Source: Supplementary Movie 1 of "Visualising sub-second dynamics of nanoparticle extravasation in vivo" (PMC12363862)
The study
The authors inject lanthanide-based upconversion nanoparticles into the bloodstream of living, anaesthetised zebrafish larvae, track single particles at video rate, and ask what their motion says about the permeability of vessel walls.

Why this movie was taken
It is an example of single-particle tracking in the brain of a 3 days post fertilisation Tg(fli1a:EGFP) larva, whose blood vessels are fluorescent. Magenta is the nanoparticle signal, filmed in wide-field at 20 frames per second, with focus kept by hand on a particle of interest. The vessels come from a confocal Z-stack, colour-coded by depth (the colour-to-depth key is not given) and laid under the particle images as a spatial reference, so they are not a live recording of the vessels. Single panel. The clock at the top shows minutes:seconds from the start, about 10 min in all; part of the recording was cut out, so the clock may jump. Scale bar 20 µm. The particle coating is not stated for this movie.

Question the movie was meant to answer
How do individual nanoparticles move over time relative to the brain vessels, and where are they found?

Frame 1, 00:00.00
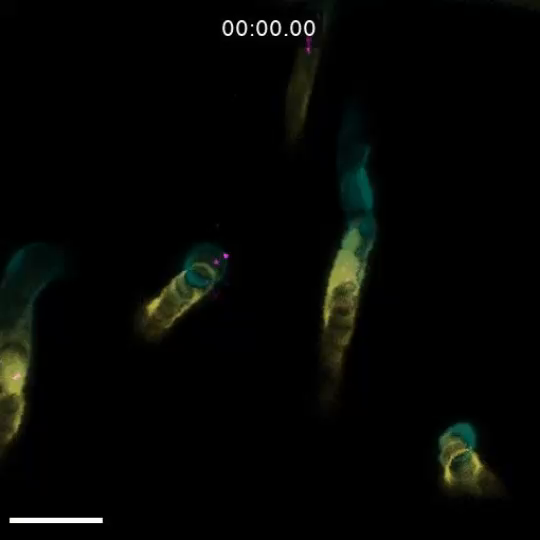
The brain capillaries in this 3-day larva are tubes of fli1a-positive endothelial cells, about 6 to 8 µm wide, threading through unlabelled neural tissue. The hollow centres seen where a vessel turns end-on are the lumens that carry blood. In zebrafish brain generally, tight junctions seal neighbouring endothelial cells and vesicle traffic across them becomes suppressed, with the blood–brain barrier still maturing around this age. A circulating nanoparticle should therefore sweep past with the flow, stick to the wall or be taken up by an endothelial cell; reaching the tissue would require a route through or between those cells. The type of motion can help separate these fates: fast and directed in blood, arrested at a wall, slow and confined or wandering inside a cell or the tissue.

At the start, the few visible particles lie mostly on or beside vessels. Two compact ones sit about 2 µm apart at the end of the short central capillary, one within its outline and one at its edge, with a fainter signal just outside. Another overlies a neighbouring capillary, and one is drawn out along a vessel's axis, perhaps carried by flow during the exposure. One frame cannot establish motion, and the projected, earlier-or-later vessel map cannot prove that an edge particle has crossed the wall.

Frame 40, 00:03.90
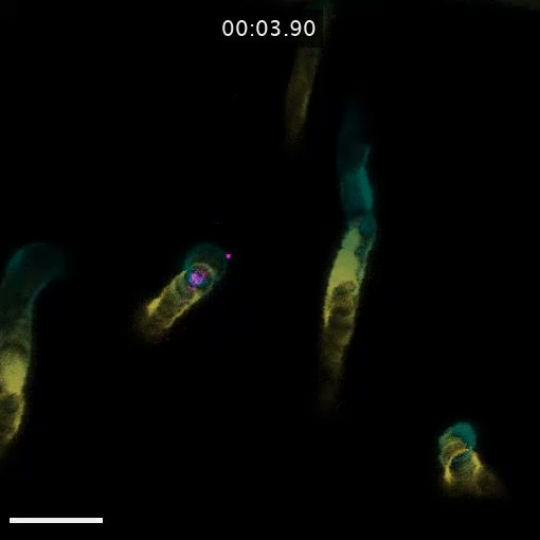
Two kinds of nanoparticle behaviour now separate: brief passage in the blood and retention at the vessel wall. The compact particle at the edge of the central capillary stays there for all 3.9 s, shifting only about 0.5 µm, whereas blood in larval brain capillaries generally travels hundreds of micrometres per second. It is therefore shielded from flow, probably adhering to the luminal endothelial surface or already inside or just beyond the endothelial cell. So small a shift could equally be tissue movement.

Its companion is gone within 0.6 s, as are the particles over the other two vessels, so the initial pair was a chance meeting. Meanwhile, hazy patches come and go over the central capillary's lumen and the neighbouring vessels, most likely circulating particles passing out of focus. A hazy patch briefly beside the central capillary is not evidence of leakage, since defocus blurs its position. The blood still carries particles, but no wall crossing is visible.

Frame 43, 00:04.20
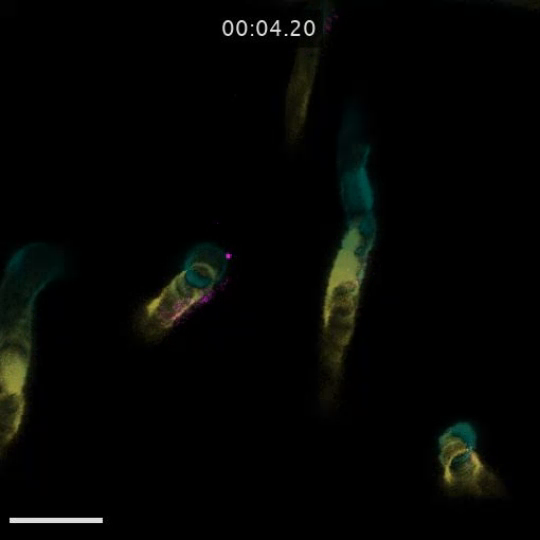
Blood flow is carrying a nanoparticle through the central capillary while the edge particle stays put. The hazy signal over the end-on lumen is gone, and a patchy streak about 17 µm long now runs along the capillary's axis. If one particle drew it within a single exposure (at most 50 ms), it moved at roughly 300 µm/s or more, in keeping with capillary blood flow and far too fast for diffusion or vesicle transport. Two or more blurred particles could make a similar streak, and its direction cannot be read. Another faint patch beside the uppermost vessel is probably also circulating.

The edge particle, only about 5 µm from the streak's end, does not shift detectably, which strengthens the case that it is held or shielded from flow. Part of the streak lies 1–2 µm outside the mapped wall, on the same side as the held particle. Blur or map misalignment probably explains this better than leakage, so the held particle could still be on the luminal surface.

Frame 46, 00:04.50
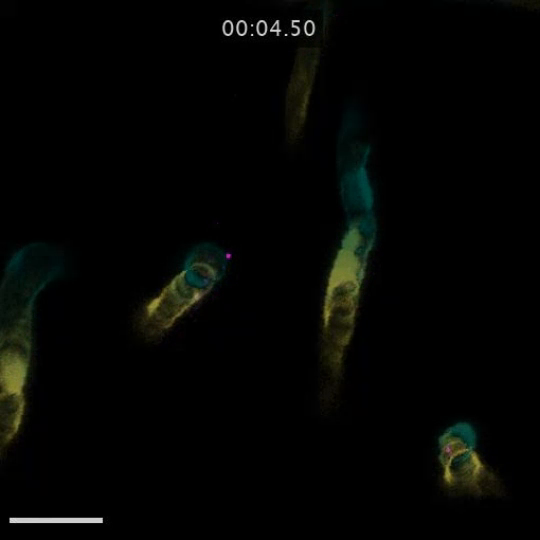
The capillary has cleared the nanoparticle signal of the streak within 0.3 s, as expected if the blood carried it on. Nothing comparable remains along the wall or in the tissue where part of the streak lay outside the vessel outline, which weakens leakage as an explanation and favours blur or map misalignment. Only faint traces persist near the end-on lumen and on the wall beside it, probably other defocused particles in transit, though one frame cannot exclude brief adhesion.

A new, slightly fuzzy particle now overlies the small capillary at the lower right, inside its outline. It probably arrived with the blood, but whether it is passing or has been captured by the endothelium is still open.

The edge particle has not moved detectably, so it has stayed put while the streak's signal came and went nearby. That fits firm retention, but does not show which side of the endothelium holds it.

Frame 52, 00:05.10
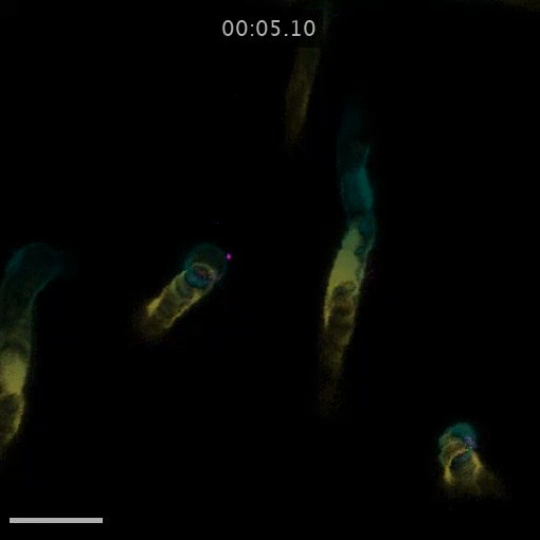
Blood flow keeps renewing the nanoparticles in the capillaries, and the endothelium of the lower-right vessel did not retain the one that appeared there. That particle is gone within 0.3 s, while the edge particle on the central capillary stays compact, so a change of focus is an unlikely cause. It was probably in transit, or touched the wall only briefly. By 5.10 s a hazier patch lies about 5 µm away over the same vessel, most likely another passing particle, though a return of the first cannot be excluded.

The central capillary shows the same turnover: a diffuse patch over its shaft and wall at 4.80 s is gone by 5.10 s, when faint signal lies over the end-on lumen. A weak patch just outside the neighbouring long capillary is too blurred to indicate leakage.

The edge particle shifts by no more than about 0.2 µm, now held for 5.1 s. This argues against free diffusion in fluid, but still fits luminal adhesion, endothelial uptake or trapping just outside the wall.

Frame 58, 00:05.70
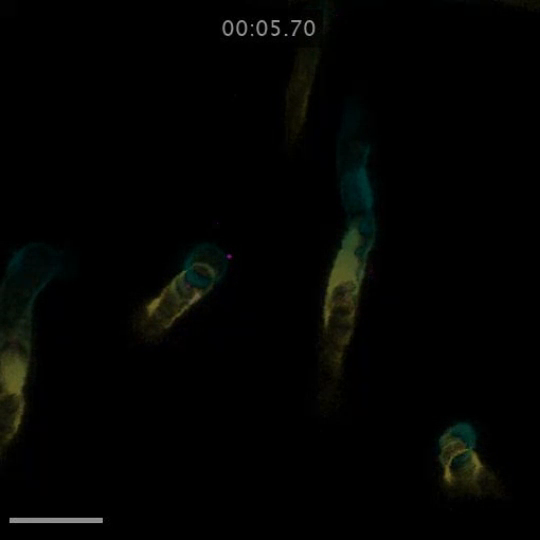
The bloodstream is still delivering nanoparticles to these capillaries and clearing them within fractions of a second, while the wall-associated particle remains held. At 5.40 s a diffuse patch covers the shaft of the central capillary and spills past its wall, and by 5.70 s only traces are left, as expected of defocused particles in transit. The patch over the lower-right vessel shifts within its outline and then disappears, so there is no sign of lasting capture there.

Beside the long capillary, the faint signal just outside the wall brightens into a patch about 5 µm long, then fades to a trace at nearly the same place. Successive particles following the lumen, with the vessel map slightly offset, would explain this, but a retained particle out of focus is also possible. Because signal spills past the same side of the central capillary, a map offset could also make the edge particle look farther out than it is.

That particle has shifted only about 0.1 µm since 5.10 s, with no visible step into the tissue.

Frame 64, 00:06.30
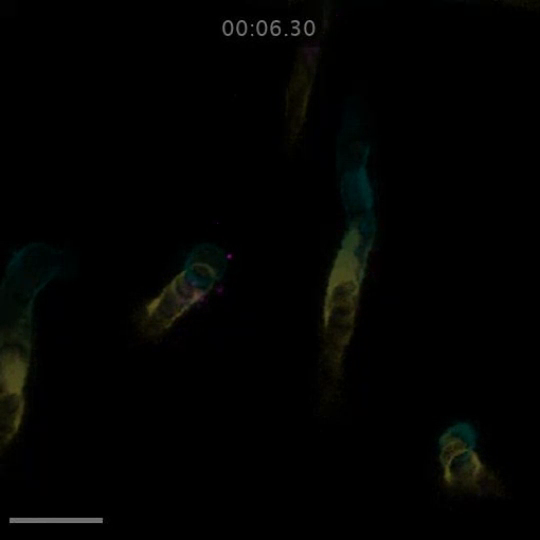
The blood brings another pulse of nanoparticles through the central capillary. Its shaft is nearly clear at 6.00 s, but by 6.30 s diffuse signal covers the lumen and wall, with a small, fuzzy spot about 2 µm beyond the outline. The spot appeared within 0.3 s along with signal inside the vessel, so it is more likely part of a blurred circulating particle, or displaced by map misalignment, than a particle that has just crossed the endothelium. If it stays after the lumen clears, retention or a position outside the vessel would become more plausible.

Delivery is intermittent elsewhere too: signal over the lower-right vessel at 6.00 s is gone by 6.30 s, when the uppermost vessel gains a patch. Beside the long capillary only a very faint trace remains, giving little support to a retained particle there.

The edge particle, about 7 µm from the new spot, has not moved detectably. Its hold has now lasted 6.3 s through repeated passages, but which side of the endothelium it occupies is still unresolved.

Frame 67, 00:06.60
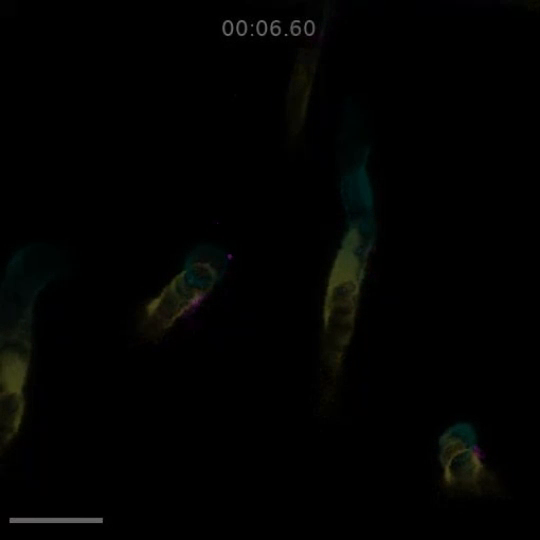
The blood has carried on or replaced the previous pulse of nanoparticles, and the fuzzy spot about 2 µm outside the central capillary is gone within 0.3 s. It therefore gives no evidence of retention in the tissue and was most likely in transit. Signal over the shaft is now concentrated in a patch about 5 µm long, along and just beyond one wall. This could be a blurred circulating particle or a brief contact with the endothelium.

New or shifted patches also lie at the edges of the lower-right, long and uppermost vessels, all toward the same side. Four separate vessels leaking the same way at once is improbable, so this strengthens the case for a vessel map offset of a micrometre or more.

The edge particle, still without detectable movement at 6.6 s, sits on that side too. Correcting such an offset would bring it toward the endothelium or lumen, so its apparent position outside the outline is weak evidence of crossing.

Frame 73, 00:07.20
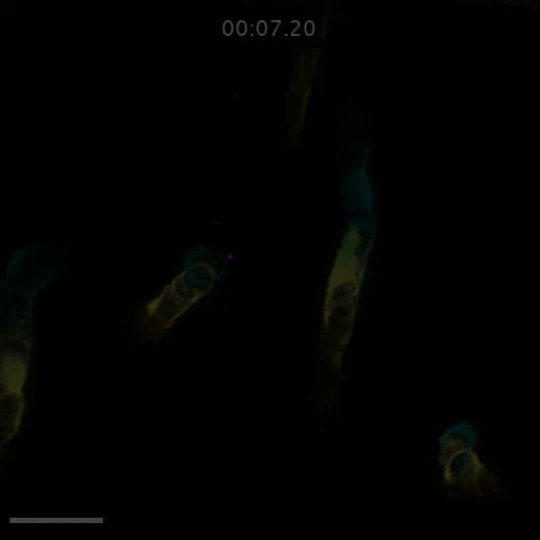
The blood has swept the wall-side patch off the central capillary, so the endothelium did not capture it. At 6.90 s a blurrier patch lies about 5 µm farther down the shaft, just outside the same wall, with a small trace near the end-on lumen; by 7.20 s both are gone. If the patches were one particle, it would have averaged only about 20 µm/s, well below flow speed, so successive particles in transit are more likely than one sliding along the wall.

The other vessels turn over too: the lower-right patch clears, and a compact signal appears over the left-hand vessel at 6.90 s and is absent at 7.20 s. The whole image, clock included, is fading, so weak signals may be missed, and the edge particle's dimming is not evidence that it left focus or was lost.

That particle again shifts only 0.1–0.2 µm, extending its retention to 7.2 s with no visible crossing. Its tiny shifts since the start all run the same way, however, and add up to about 0.9 µm away from the capillary's end. That is too slow and steady for free diffusion; slow tissue drift or a creep along the wall or inside the endothelial cell would explain it.

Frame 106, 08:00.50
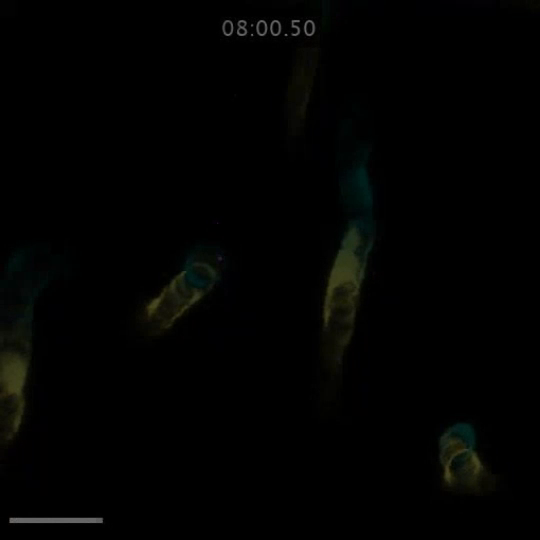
Nearly eight minutes later, a nanoparticle is still associated with the central capillary's wall, so if this is the same one, the endothelium or its immediate surroundings have held it for minutes rather than seconds. It now lies about 2 µm closer to the vessel, over the faint outline of its end, and stays put from 07:59.90 to 08:00.50. Free diffusion in fluid would probably have carried it tens of micrometres away over that time. Confinement on the luminal surface, in an endothelial vesicle or just outside the wall would all fit.

The cut hides the path, so a different particle may be present. The apparent inward shift could be slow drift, a brief vesicle run or larval movement relative to the fixed vessel map; it shows no escape into the brain tissue.

The hazy signals of circulating particles are now almost absent. The picture is dim, but such patches were still visible at an equally dim stage just before the cut, so the blood has probably been partly cleared of particles, unless the hand-held focus now sits at a depth where they are missed.

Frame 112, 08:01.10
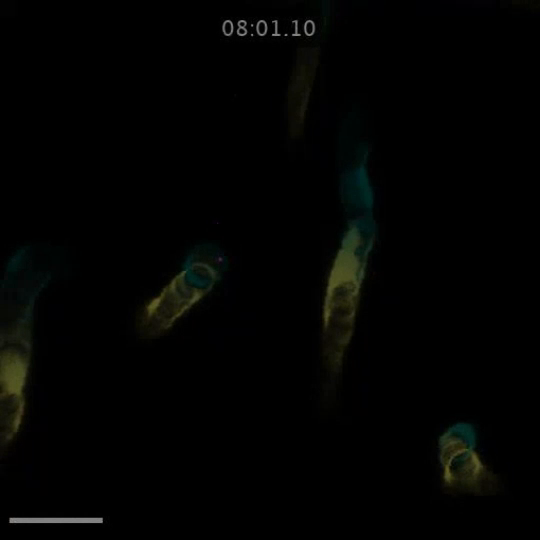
The nanoparticle at the end of the central capillary is still held. It shifts by no more than about 0.3 µm between 08:00.50 and 08:01.10, with no consistent direction. As the picture brightens, the faint vessel outline shows more clearly around it, placing it over the rim of the capillary's end rather than in open tissue. This fits attachment to the endothelium or uptake into it, but the map's uncertain alignment means a site just outside the wall remains possible.

A much fainter, pinpoint signal about 8 µm beyond it, over unlabelled tissue, also stays put at all three time points. It has sat at exactly the same place since before the cut, while the held particle's position changed by about 2 µm, so it is most likely a fixed camera pixel and not a particle that has crossed.

The capillaries show only very faint, doubtful traces of circulating particles, even in the brighter image. This modestly supports a depleted blood pool, although the fade-in is incomplete.

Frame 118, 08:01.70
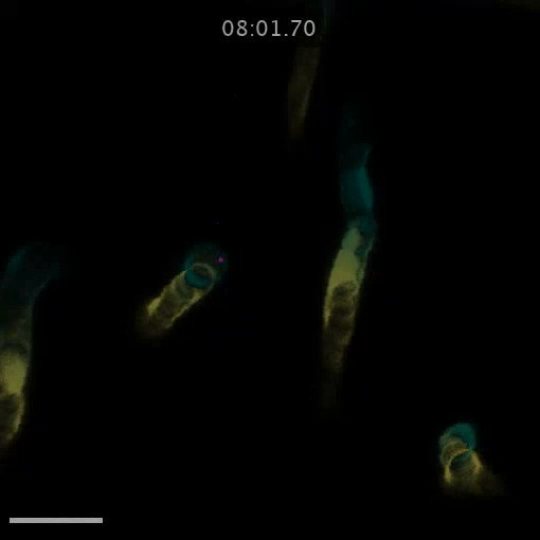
The blood probably still carries a few nanoparticles through the central capillary. At 08:01.40 a second, fainter and fuzzier signal appears about 3 µm from the held particle, inside the outline of the capillary's end, and it is gone by 08:01.70. Such a brief visit fits a circulating particle in transit or one that touched the endothelium only momentarily, though a particle moving briefly through focus is also possible. The blood pool is therefore probably sparse rather than empty.

The held particle stays compact and moves no more than about 0.2–0.3 µm, with no step along the wall or into the tissue. That again points to firm confinement, but adhesion, endothelial uptake and trapping just outside the wall remain equally possible.

The pinpoint signal over the tissue is still motionless, and a second, equally tiny and fixed one lies farther from any mapped vessel, making camera pixels a likelier explanation than escaped particles.

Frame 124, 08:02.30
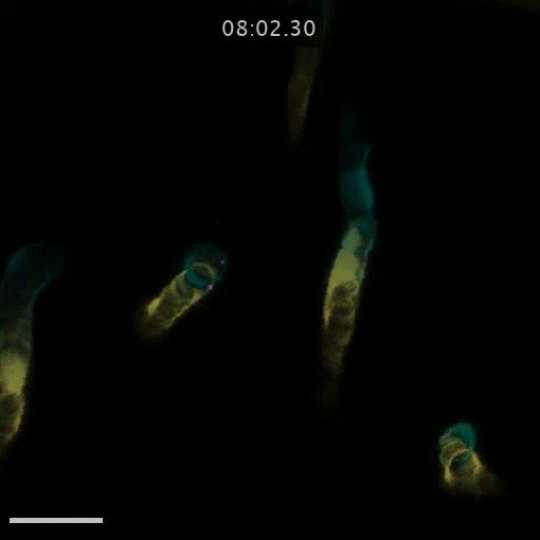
The blood has probably brought another nanoparticle to the central capillary's wall. Nothing is visible there at 08:02.00, but by 08:02.30 a compact, bright particle lies on the mapped wall near the end-on lumen, about 6 µm from the held one. Its sharpness suggests it moved less than about 1 µm during the exposure, so it is probably slowed or caught at the endothelium, although flow along the line of sight, where the vessel turns, could also keep it compact. One frame cannot separate lasting adhesion from a brief touch, and its sudden appearance gives no evidence of crossing.

The held particle dims and shifts about 0.6 µm along the capillary's rim in two small steps, more than in the preceding intervals. This could be loose tethering, short-range movement inside an endothelial cell or slight tissue and focus drift. It remains confined to the vessel's end, with no escape into brain tissue.

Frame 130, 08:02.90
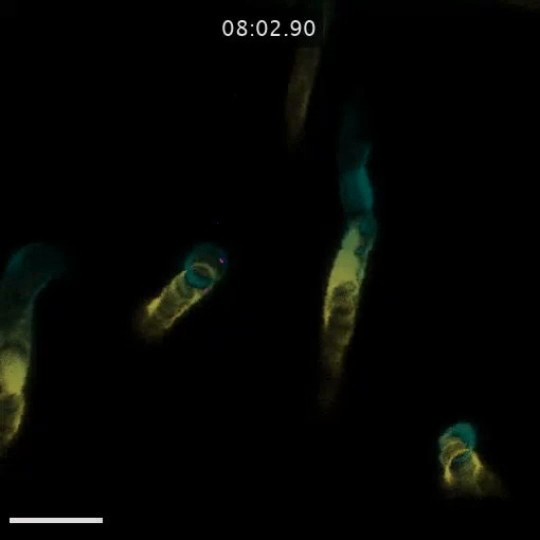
The capillary wall did not hold the newly arrived nanoparticle continuously: the compact signal near the end-on lumen is gone by 08:02.60, so it was probably in transit or touched the endothelium only briefly. A weaker, fuzzier signal lies about 1–1.5 µm away along the same wall at 08:02.90. This could be another circulating particle, or the first returning to focus after moving a little along the wall. Repeated appearances there might reflect slower flow near the wall or the vessel's turn, but two sightings cannot establish a preferred capture site.

A brief signal beside the uppermost vessel at 08:02.60 also suggests that the blood still carries a few particles.

The held particle brightens again and shifts only about 0.3 µm, partly back toward its earlier position. That favours jitter around a tether, small tissue movement or focus change over sustained transport through the endothelial cell. Its slightly elongated shape could be motion within the exposure, but there is no step into brain tissue.

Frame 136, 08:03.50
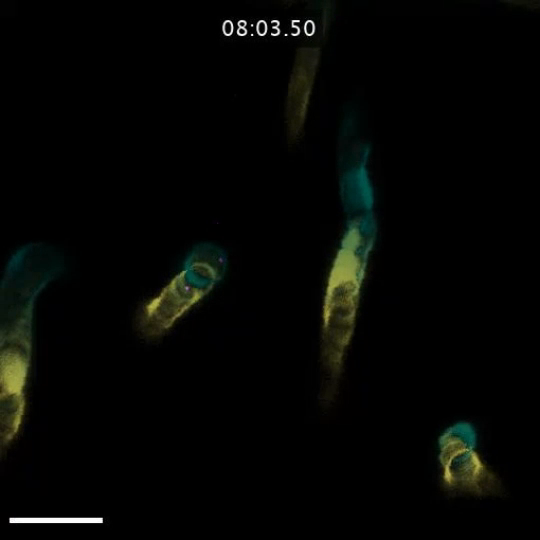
The blood is still delivering nanoparticles to the central capillary, and some appear to slow at its turn. At 08:03.20 an intense, irregular signal about 3 µm across replaces the faint one at the wall; it could be a cluster, several particles together or one moving during the exposure. By 08:03.50 only a compact, dimmer particle remains, inside the vessel outline.

The three positions advance about 2 µm per 0.3 s, from the wall over the vessel's interior. A single particle would be averaging only about 7 µm/s, far below capillary flow, as if rolling or repeatedly touching the endothelium. The large brightness changes make successive particles at least as likely, and nothing moves outward into tissue.

A signal inside the lower-right vessel at 08:03.20 is gone 0.3 s later, again fitting transit. The held particle, dimmer but shifted by no more than about 0.3 µm, remains confined at the capillary's end, still on an unresolved side of the wall.

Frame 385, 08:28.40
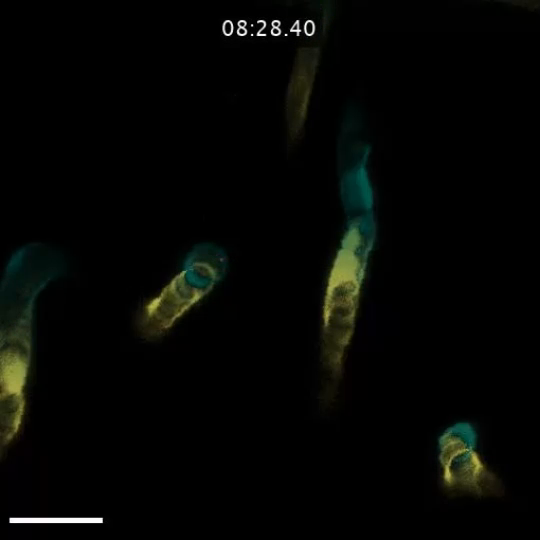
The central capillary's wall, or the space just outside it, keeps hold of its nanoparticle for another 25 s. Whenever it can be detected, the particle lies within about 0.5 µm of its average position, with no cumulative direction and no longer excursion, and its spread barely grows from one second to several. Free diffusion in fluid would probably carry it many micrometres in that time, and sustained motor transport of a vesicle at typical speeds would also show. A firm tether, an almost stationary endothelial compartment or a tight pocket outside the wall all remain possible. It dims out at times, which may only be a change of depth.

The endothelium did not keep the particle at the capillary's turn, which is gone by 08:03.80, but the blood keeps bringing others close to that site. Brief signals appear there at 08:06.20, 08:21.50, 08:25.10 (the brightest) and 08:26.60, and each is absent 0.3 s later. The left-hand vessel also flashes at 08:07.40 and 08:11.30. The circulation is therefore sparse but not empty, and repeated visits to the turn suggest that particles slow or come into focus there. None of them is retained, and nothing visibly escapes into the brain tissue.

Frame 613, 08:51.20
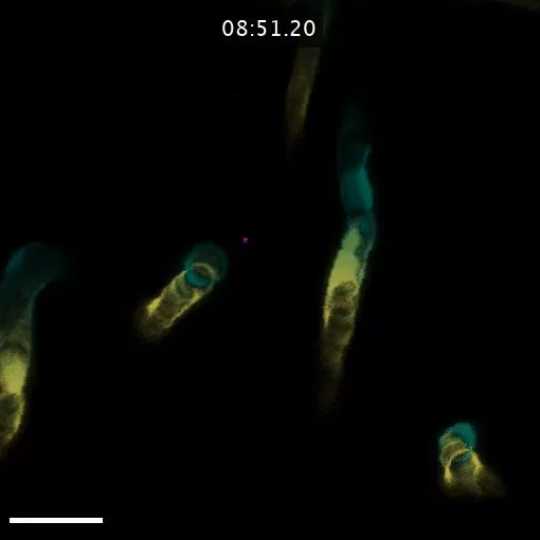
The nanoparticle's long confinement at the central capillary ends here, and it travels out beyond the mapped vessel. From about 08:38 it creeps roughly 1.5 µm along the vessel's rim; at 08:47.30 it sets off, crosses the mapped outline and by 08:51.20 lies about 6 µm away, some 5 µm outside the wall. That distance exceeds the suspected map offset. Its path can be followed without a break, in steps no longer than about 1.3 µm per 0.3 s, so one particle makes the journey and a substitution is unlikely.

The particle moves in bursts along a nearly straight line that continues the capillary's axis: about 2.4 µm/s for the first 1.2 s, a pause of about half a second, then on again, averaging about 1.6 µm/s. It brightens roughly threefold as it leaves, so it probably also changes depth. This is far below blood flow, but possible for release into a fluid-filled space outside the wall or for fast motor transport in a cell. A perivascular pocket with an exit, or discharge from an endothelial vesicle, now looks more plausible than a firm tether.

The particle was already at the rim, so its departure does not show when it passed the endothelium, or whether it went through or between cells. An unmapped vessel or a shift of the larva beneath the fixed map remain possible. A brief signal beside the uppermost vessel at 08:47.30 suggests that a few particles still circulate.

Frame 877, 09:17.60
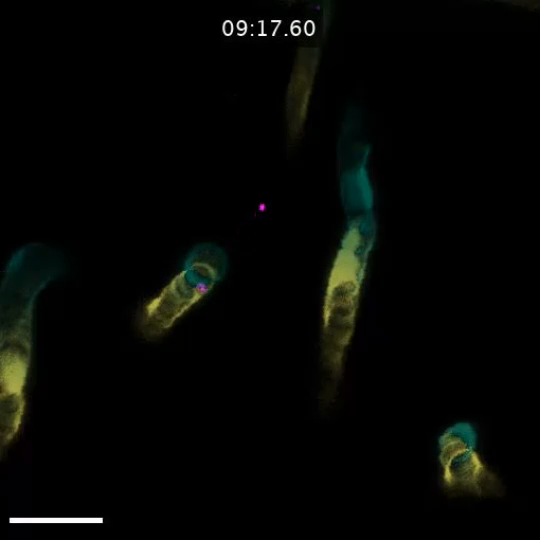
The nanoparticle is now most likely moving through brain tissue, slowly and along a preferred line. Until 09:04.40 it shuttles back and forth, at times covering almost 3 µm in 1.2 s, with little net gain. It then works outward by nearly 5 µm, slips back less than 1 µm and pauses for about 2 s near 09:12, and advances another 4 µm or so at about 1 µm/s, ending about 12 µm from the central capillary's mapped wall. It is far slower than blood and covers less ground than a small particle diffusing freely in water probably would.

Nearly all of this travel lies along the line by which the particle left the vessel, several times longer than it is wide. That suggests a narrow path: a channel in the extracellular space, the outside of a fine unmapped vessel branch, or a cell process in which motors pull a vesicle in runs and pauses. Hindered diffusion through an isotropic mesh fits less well.

Circulating signals keep mapping onto the central capillary, from 08:52.10 to one at its turn at 09:17.60, so a shift of the whole larva is unlikely to explain the particle's 8 µm displacement. An unmapped, poorly perfused vessel remains possible. The particle's route through or between endothelial cells is unknown.

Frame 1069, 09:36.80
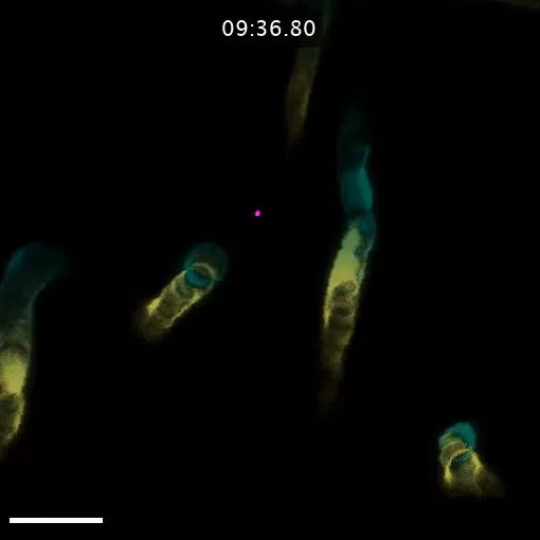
The brain tissue now seems to be holding the nanoparticle: its outward travel stops, and over 19 s it ends about 1.5 µm back toward the central capillary, still roughly 10 µm outside the mapped wall. It typically shifts only about 0.1 µm in 0.3 s and never lies more than about 1.2 µm from its average position; the one clear move is about 1 µm inward between 09:23.90 and 09:27.20.

A small particle diffusing freely in water would probably have spread more than 10 µm. The stall and reversal also weaken the idea of steady drift in interstitial fluid. A narrow or sticky pocket of extracellular space, or a resting compartment inside a cell, would fit, and together with the earlier run suggests stop-and-go movement. The particle looks brighter and broader sideways for most of 09:21 to 09:33, too long for a burst of motion, so a change of focus or depth is likelier.

The capillary's turn did not retain its particle, gone by 09:20.90. The blood still brings others: brief signals lie on the long capillary at 09:26.90, over the central capillary's end at 09:27.80 and near its turn at 09:36.20. The map therefore still matches the vessels to within a few micrometres, although such glimpses cannot separate sub-micrometre larval movement from the tissue particle's own. An unmapped, poorly perfused vessel remains possible.

